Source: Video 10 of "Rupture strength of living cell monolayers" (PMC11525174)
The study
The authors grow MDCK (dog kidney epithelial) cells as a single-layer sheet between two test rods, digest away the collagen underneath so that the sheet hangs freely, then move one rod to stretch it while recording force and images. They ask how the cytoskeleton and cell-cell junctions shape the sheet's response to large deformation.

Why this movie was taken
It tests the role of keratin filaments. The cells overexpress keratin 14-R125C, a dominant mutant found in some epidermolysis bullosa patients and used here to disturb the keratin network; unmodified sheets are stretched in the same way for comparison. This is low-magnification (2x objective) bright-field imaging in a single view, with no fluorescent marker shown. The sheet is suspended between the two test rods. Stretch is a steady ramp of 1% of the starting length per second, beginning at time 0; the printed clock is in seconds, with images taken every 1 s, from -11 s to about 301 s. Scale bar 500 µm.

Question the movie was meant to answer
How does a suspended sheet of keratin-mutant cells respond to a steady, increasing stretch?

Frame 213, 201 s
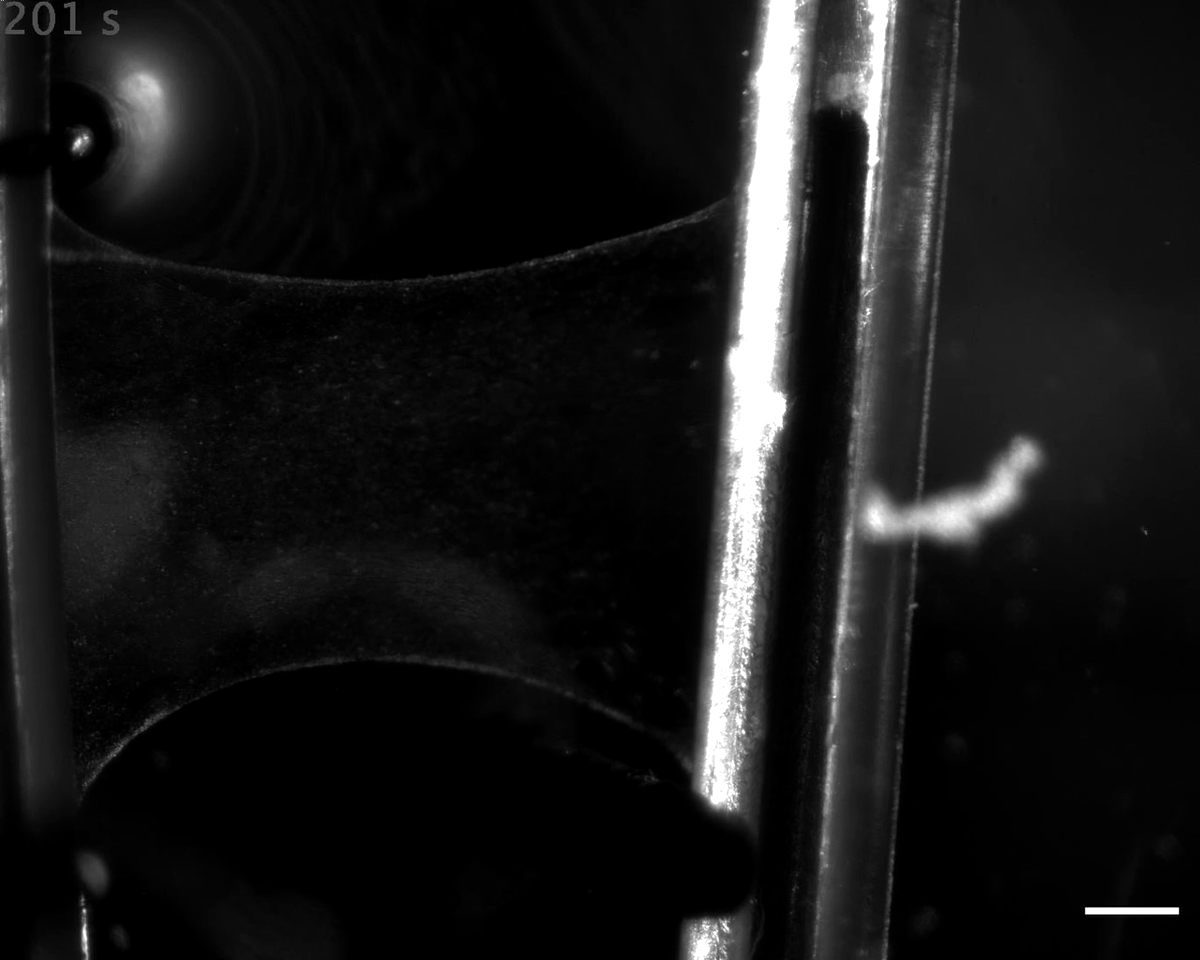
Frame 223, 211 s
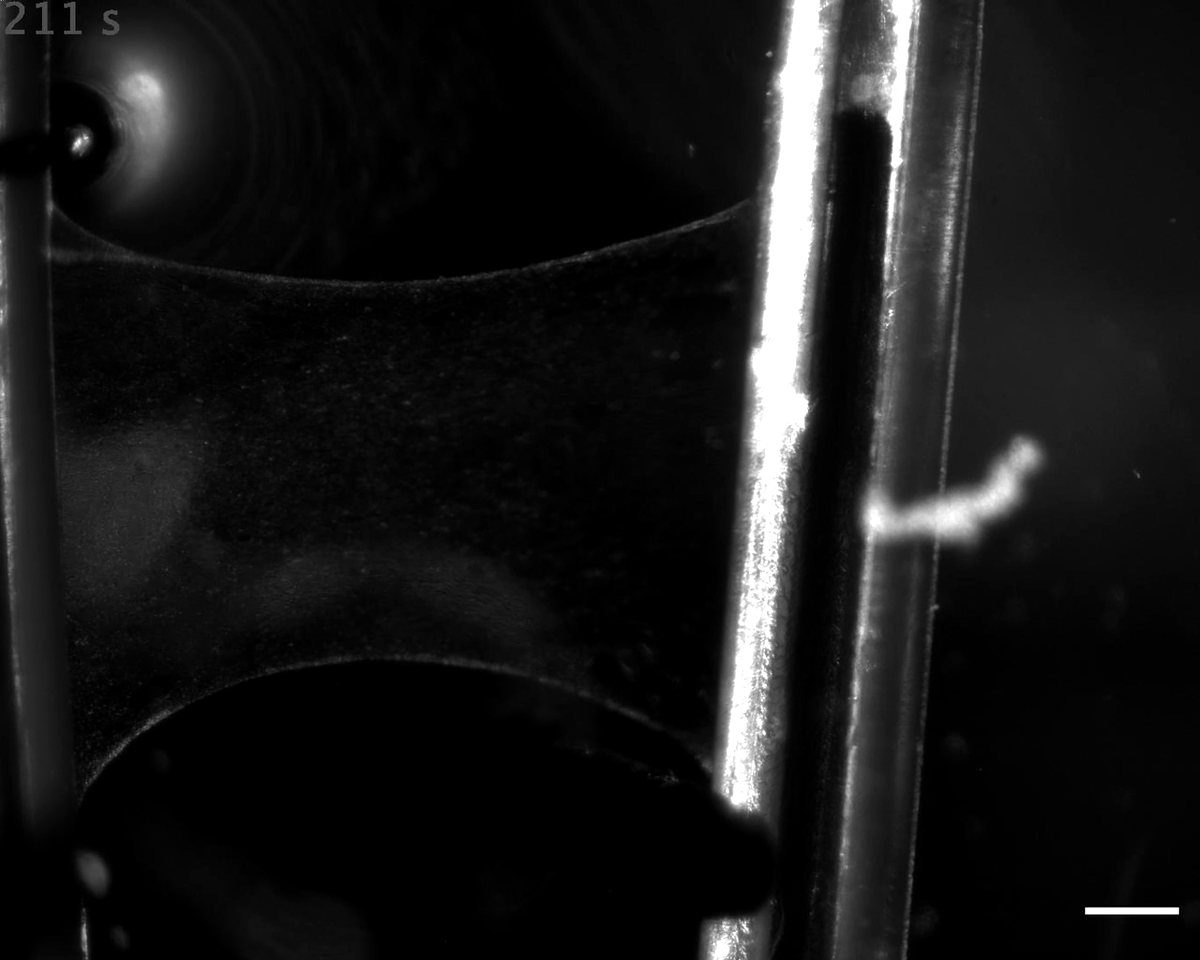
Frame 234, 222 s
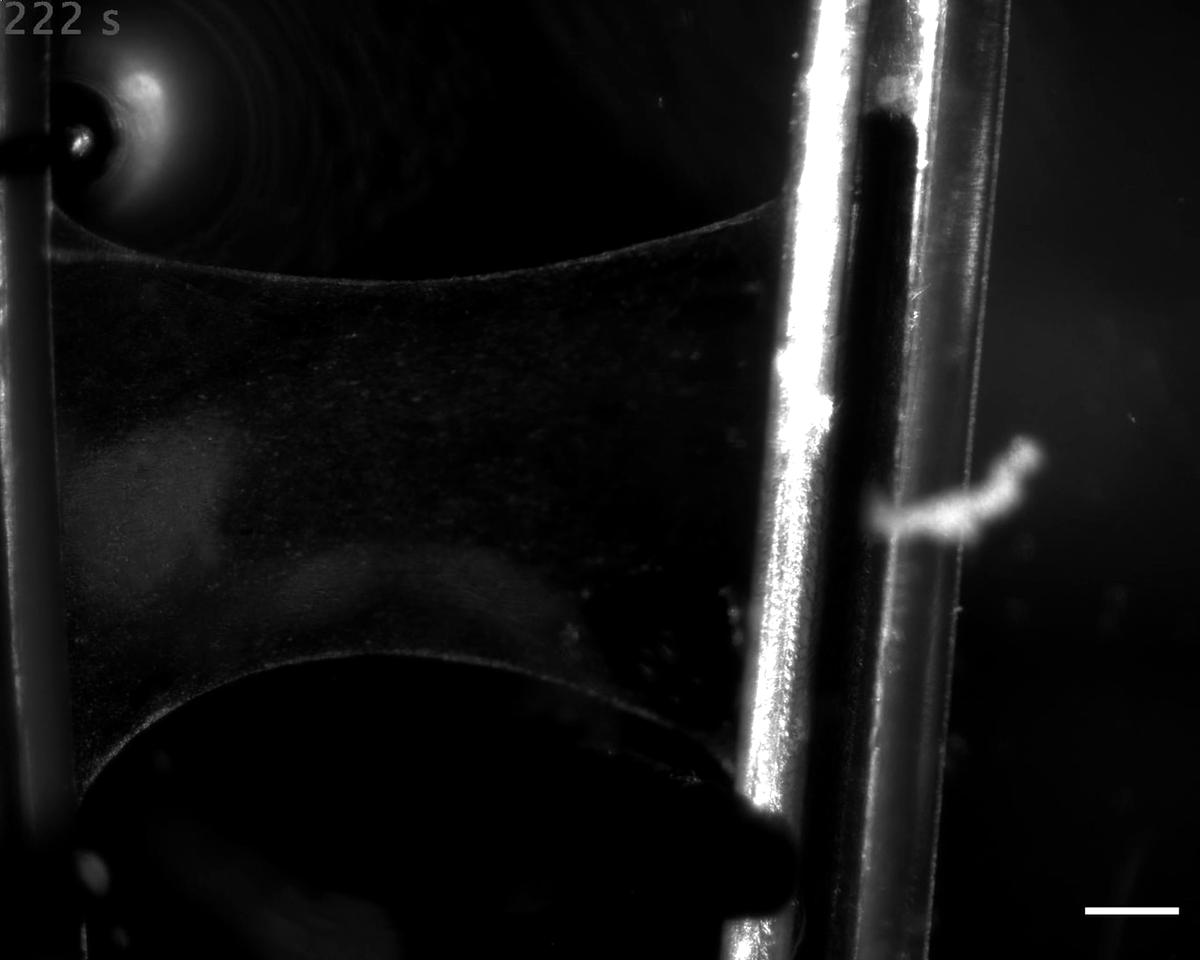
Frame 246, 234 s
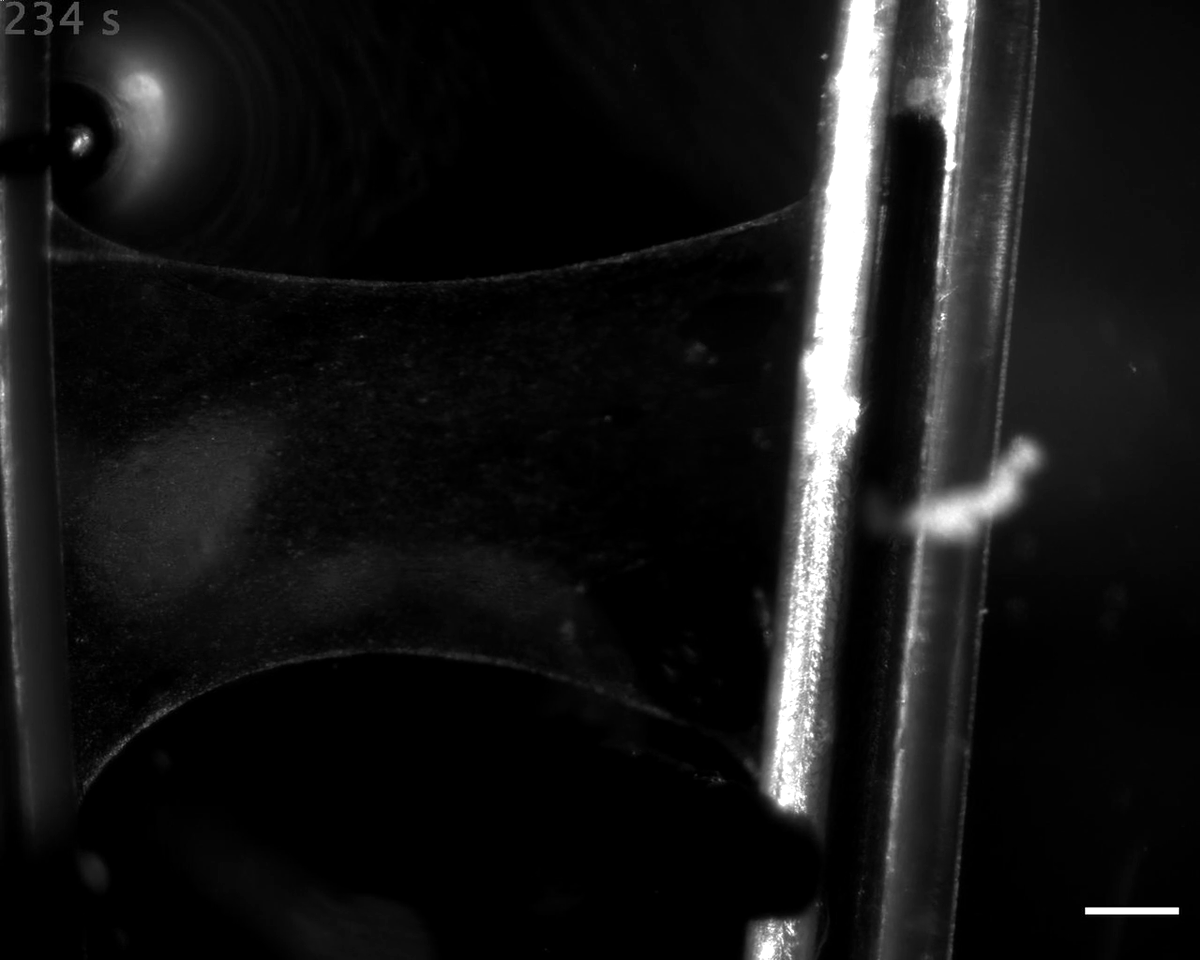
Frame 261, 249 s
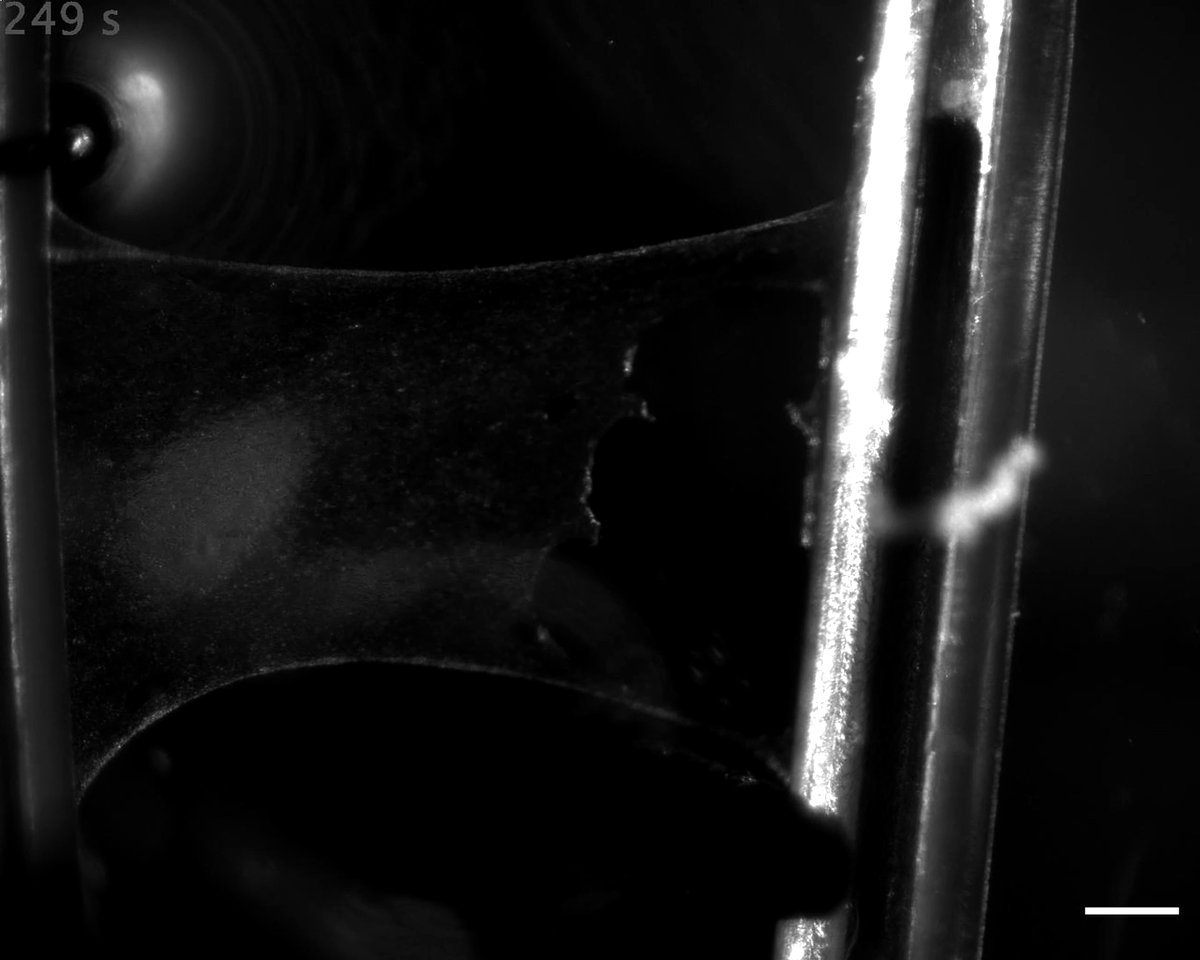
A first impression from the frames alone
Damage is stable for about 30 s, then separate holes expand together within about one second. Seen (notes and frames): the first gap opens at about 216 s and widens at the rod's pace without running across the sheet. The upper opening grows slowly from 233 s. Between 245 and 246 s the upper and middle holes, still separated by tissue, expand suddenly together, and the last strand breaks at 248 s. Inference: the sheet tolerates local damage until a shared instability is reached. Candidates are load shedding onto a shrinking ligament, a critical hole size, or stretch-triggered contraction of neighbouring cells. The simultaneous jump argues for mechanical coupling over independent cell death. For a ductile-to-rapid transition in living tissue, it is more informative than rupture strain alone.

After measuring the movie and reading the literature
Stretch concentrates beside rod, then holes join
In one keratin-mutant cell sheet, the main body gradually stopped stretching and began to recoil in the 30 s after the first hole, while a strip beside the moving rod took up the stretch, until the tissue between two holes tore within one second.

What is missing comes first: no force trace, faster film, hold experiment or second keratin-mutant movie was available, so every statement about load or keratin is untested. The burst is one event in one sheet.

The first reader's timing is right, but the steadiness is only apparent. The lower hole opens at about 216 s (frame 228), and its left edge then holds its place while the rod moves on. An upper opening follows. Between 245 and 246 s (frames 257-258) the sheet recoils by up to 33 pixels beside the lower and middle holes, fading toward the top edge and the fixed rod. The upper hole's rims spread in the same frame, and the strand below it is gone by frame 260. The rod advances 2-3 pixels per frame throughout. The middle hole began only at about frames 252-254. The main event is loss of tissue between it and the lower hole, a merger rather than separate holes jumping in parallel.

Tracking cell texture shows what the eye misses. The bulk stretched at 0.0037 per second at frame 156, 0.0023 at the first hole, 0.0014 at frame 240 and 0.0008 at frame 248, and shortened slightly during 252-256. Even stretching would give about 0.003. Stretch therefore moved into the strip beside the rod. This began before the first visible hole, so the hole did not start it.

The comparison movies do not support a keratin-specific story. Of two sheets tracked, keratin-intact NS-shRNA also shows a falling bulk share, in coarse measurements with the rod leaving the view. One hole beside its rod then bursts within about two frames. DSP-shRNA, with unlinked keratin and an edge crack, keeps a near-linear velocity profile to frame 250. WT was judged by eye and failed from an edge. Thin or poorly attached tissue near the rod, already dark at frame 222, explains the location at least as well.

The source paper, the only one I opened, reports pauses and rapid crack advances, falling tension after the peak, and merging holes under calyculin. It calls strain quasi-uniform, from earlier work, finds crack speed unchanged by the mutation, and leaves in-plane propagation to future work. I did not open Extended Data Figs. 7 and 10. What remains new is the stretch map of this one sheet. Stretch concentrating in a weak strip, followed by failure of the remaining tissue, is ordinary mechanics; I hold it at about 70% here. A keratin-specific reading is about 10%.

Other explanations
1. Rod jerk or dropped frame: excluded at 1 s resolution; below 2%.
2. Thin or poorly attached tissue near the rod (grip effect), as the reason for where the stretch concentrates: the dark strip is visible at frame 222 before the first torn edge, the NS-shRNA hole also lies near the rod, and the NS sheet shows the same falling bulk share. Favoured over keratin loss as the reason for the location (about 60%); compatible with the main explanation.
3. Critical size of a single hole: the NS-shRNA hole goes from small (frame 388) to very large (390), so several holes are not needed. In the K14 movie the lower hole was already large and did not run; about 20% as the main trigger.
4. Stretch-triggered contraction of neighbours: slow recoil at 252-256 could be active, but falling load predicts it too; no contractility readout; about 5%.
5. Independent cell death at each hole: poorly fits the same-frame change and smooth spatial decay; below 5%.

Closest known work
PMC11525174 (source; the only paper opened): reports pauses and rapid crack advances, post-peak tension fall, and merging holes under calyculin. What is left as new: a stretch map of one sheet showing the bulk ceasing to stretch before holes merge.
Not opened, seen as search results only: PMC13370384 (preprint, cell-cell contact rupture in stretched MDCK islands with altered contractility); PMC10663801 (simulated porous rock, breaking avalanches localise near failure); PMC7101206 (cavities in soft solids). The first shares the cell type, the other two only the physics.

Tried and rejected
Withdrawn from my first version: that NS-shRNA keeps stretching evenly. Re-reading checks, its velocity rise across x 80-1100 is about 0.5 to 2.0 px/s at frame 330 and about 0.5 to 1.25 (2.0 at the far right) at 370, near 1 almost everywhere at 374-382. With the rod's earlier 3 px/s and an extrapolated gap above 1,250 px, the bulk share falls from about 60% to 30-40%. The values are in half or whole pixels, the view is shifted at about frame 340, and the rod leaves the view, so whether it was still moving after about frame 380 is unknown. Bulk motion was near zero at about frame 387, before the burst.
Also rejected: hole-area segmentation; left-rod deflection as force (broad edge, exposure step at frames 151-152); rod jerk; velocity for frames 256-260 (correlation lost). Three of the seven searches were for fracture of living tissue but returned mostly materials or orthopaedics, so absence from print is not established.

